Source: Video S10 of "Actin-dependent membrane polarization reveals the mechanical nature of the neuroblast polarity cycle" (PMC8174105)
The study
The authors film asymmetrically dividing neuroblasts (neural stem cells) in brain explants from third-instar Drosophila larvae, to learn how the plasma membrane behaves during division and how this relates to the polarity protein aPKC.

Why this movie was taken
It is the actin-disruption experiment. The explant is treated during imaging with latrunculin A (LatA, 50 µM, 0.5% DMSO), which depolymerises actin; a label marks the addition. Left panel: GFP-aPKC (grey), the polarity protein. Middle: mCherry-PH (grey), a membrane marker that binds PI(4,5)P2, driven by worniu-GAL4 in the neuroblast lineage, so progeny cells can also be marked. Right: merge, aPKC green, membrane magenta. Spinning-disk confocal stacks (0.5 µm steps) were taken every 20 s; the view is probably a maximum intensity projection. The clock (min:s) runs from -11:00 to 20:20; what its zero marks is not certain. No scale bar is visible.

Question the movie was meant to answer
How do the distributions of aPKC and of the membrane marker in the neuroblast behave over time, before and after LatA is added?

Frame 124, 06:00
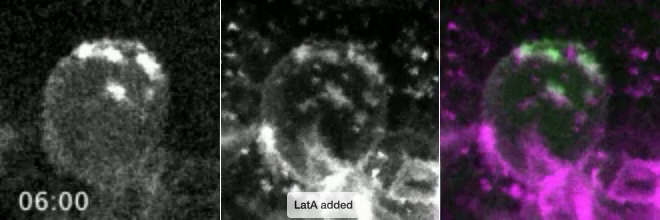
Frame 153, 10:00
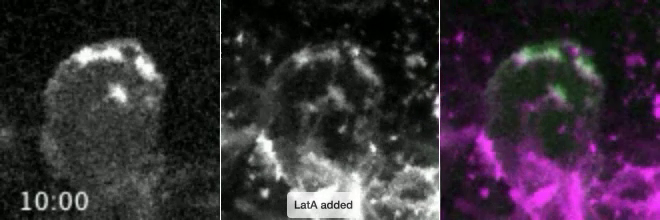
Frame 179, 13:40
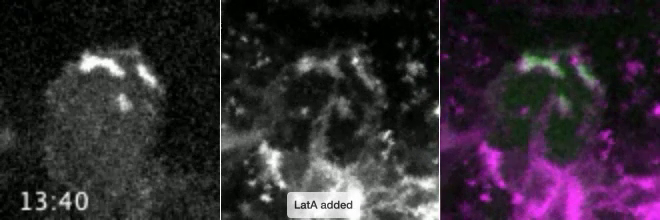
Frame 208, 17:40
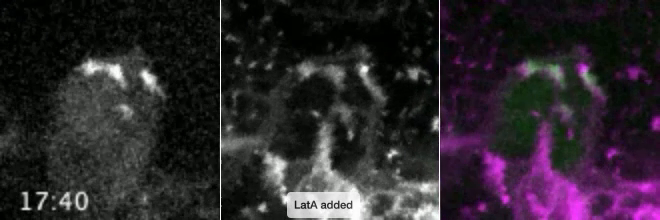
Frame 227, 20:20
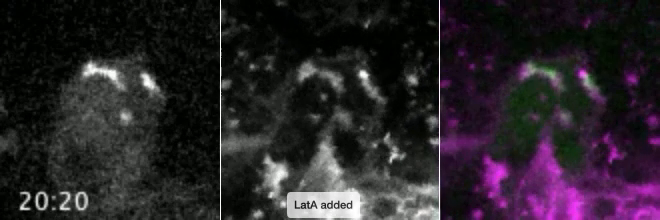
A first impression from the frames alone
Dense aPKC patches outlast the release of the loose membrane pool, so taking the cap apart may also need actin. Frames: the flank rim is nearly gone by about 13:00 while the cytoplasm brightens, yet the two main patches stay bright and separate to 20:20. Knowledge: untreated neuroblasts disperse the cap at the end of mitosis, with cortical movement contributing. Inference: if this cell has left mitosis, release of loose aPKC is under cell-cycle control but dense patches cannot be dismantled without actin flow, making actin a disassembly as well as an assembly factor. A mitotic delay is the main alternative.

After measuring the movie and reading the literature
Actin-free aPKC patches linger but shrink
In one fly neural stem cell treated with an actin-destroying drug, the polarity protein aPKC leaves most of the cell edge while three dense patches remain but shrink; the authors already report the lasting patches, and the same laboratory had already reported that taking the cap apart depends on actin.

Do dense aPKC patches that outlast the diffuse pool under latrunculin show that actin is needed to take the polarity cap apart? The deciding tests cannot be run here: the cell has no chromosome marker, and none of the four other movies opened shows aPKC under LatA. Everything measured on treated aPKC is one cell.

The basic picture is real. Clock zero is close to nuclear envelope breakdown. A flank rim of aPKC peaks near 8 min and is lost between 8.5 and 11.5. Three of three patches remain at 20:20. In one untreated cell, Video S5, the cap breaks up between 13.8 and 15.3 min and only 1% of its excess remains at 24.

Two parts of the description fail. Cytoplasmic brightening is mostly falling background plus a local blob in histogram-matched images. And the patches shrink: excess aPKC is 0.43-0.48 of its 5 min value by 20 min. In two of three the loss is a step from about 10 to 15 min; the left patch has no consistent step time.

Several measurements count against a strong reading. GFP outside the cell also falls to about 0.6 by 20 min, so much of the total loss may be fading, although it falls only 5-10% in the step window. The membrane marker, measured in its own mask, holds over the step in the left and right patches but drops in the central one, where progeny membrane intrudes. The cell narrows from 10 min. The rim ends before the patch step does.

The change at 10 min may be mitotic exit. One LatA cell with labelled histone, Video S4A, reaches anaphase about 10 min after its nuclear haze resolves, and a LatA cell elsewhere became binucleate. But the untreated S5 cell holds its cap to 14 min. I put timed exit just under even odds; delay is open.

The source paper reports the observation: diffuse aPKC dissipates while patches persist in all 21 neuroblasts, and Figure 4F is this movie. It does not call this failed disassembly. The same laboratory did in 2019, with a histone marker: limited cap dissociation under LatA, patches staying near the pole before dissipating, and disassembly depending nearly completely on actin. 'Before dissipating' also contradicts the strong form, that dense patches cannot be dismantled without flow.

So actin as a disassembly factor is sound but already known. What remains is a possible timed, partial unloading of patches without actin flow, in two of three patches of one cell, cause untested. It needs repeating with a histone marker and uncorrected intensities.

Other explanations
1. Mitotic delay, cell still in metaphase (0.3). For: no marker, no furrow, no clear nucleus; an S5 nucleus reappears only near 30 min, so its absence says little. Against: LatA cell in S4A reaches anaphase about 10 min in (n=1).
2. Patches last only because they hold more aPKC, as the authors allow; 0.4 as a contributor. For: patches and rim both decline. Against as sole cause: right and central level off at 0.43-0.47 after 15 min.
3. Shape change or deterioration causes the decline (0.25). For: narrowing from 10 min, progeny membrane intruding near the central patch, central PH falling to 0.65. Against: left and right PH do not fall over 10-15 min.
4. Fading or histogram-matching artefact (0.25 for the total decline, 0.1 for the step). For: outside GFP falls to about 0.6 by 20 min. Against for the step: outside GFP falls only 5-10% in the step window.

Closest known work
PMC6524966 (opened), Oon and Prehoda 2019, nearest: LatA near cap coalescence, with histone and time from NEB, gives 'limited cap dissociation', with most patches 'remained near the apical pole before dissipating'; cap formation and 'its disassembly during anaphase' depend 'nearly completely' on actin. Same: the central inference. It also says patches dissipate, which counters the strong claim. Left as new: only the possible timed, partial loss while the membrane domain stays, in 2 of 3 patches of one cell.
PMC8174105 (opened): source, same movie and two pools.
PMC8641948 (opened): enrichments stay apical under LatA or CytoD; anaphase flow reversal depolarises aPKC.
PMC5783611 (opened): LatA after NEB spreads aPKC round the cell; LatA cell fails cytokinesis and becomes binucleate.
PMC7211019 (abstract only): cell-cycle-dependent Par condensates; a lead, not a test.

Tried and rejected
My first reading, that all patches lose half in one shared step with PH retained, is narrowed: the left patch has no consistent step, outside GFP fades to about 0.6 by 20 min, and PH by its own mask falls 16-23% by 10 min and to 0.65 in the central patch at 15. Late nucleus read from the lower-left dark area (0.93 to 0.53): rejected, progeny membrane lies beside it. Cytoplasmic brightening as a measure of released aPKC: rejected. Steady or exponential decline alone: fits right and central worse than a step (R2 0.50-0.91 against 0.98-0.99).

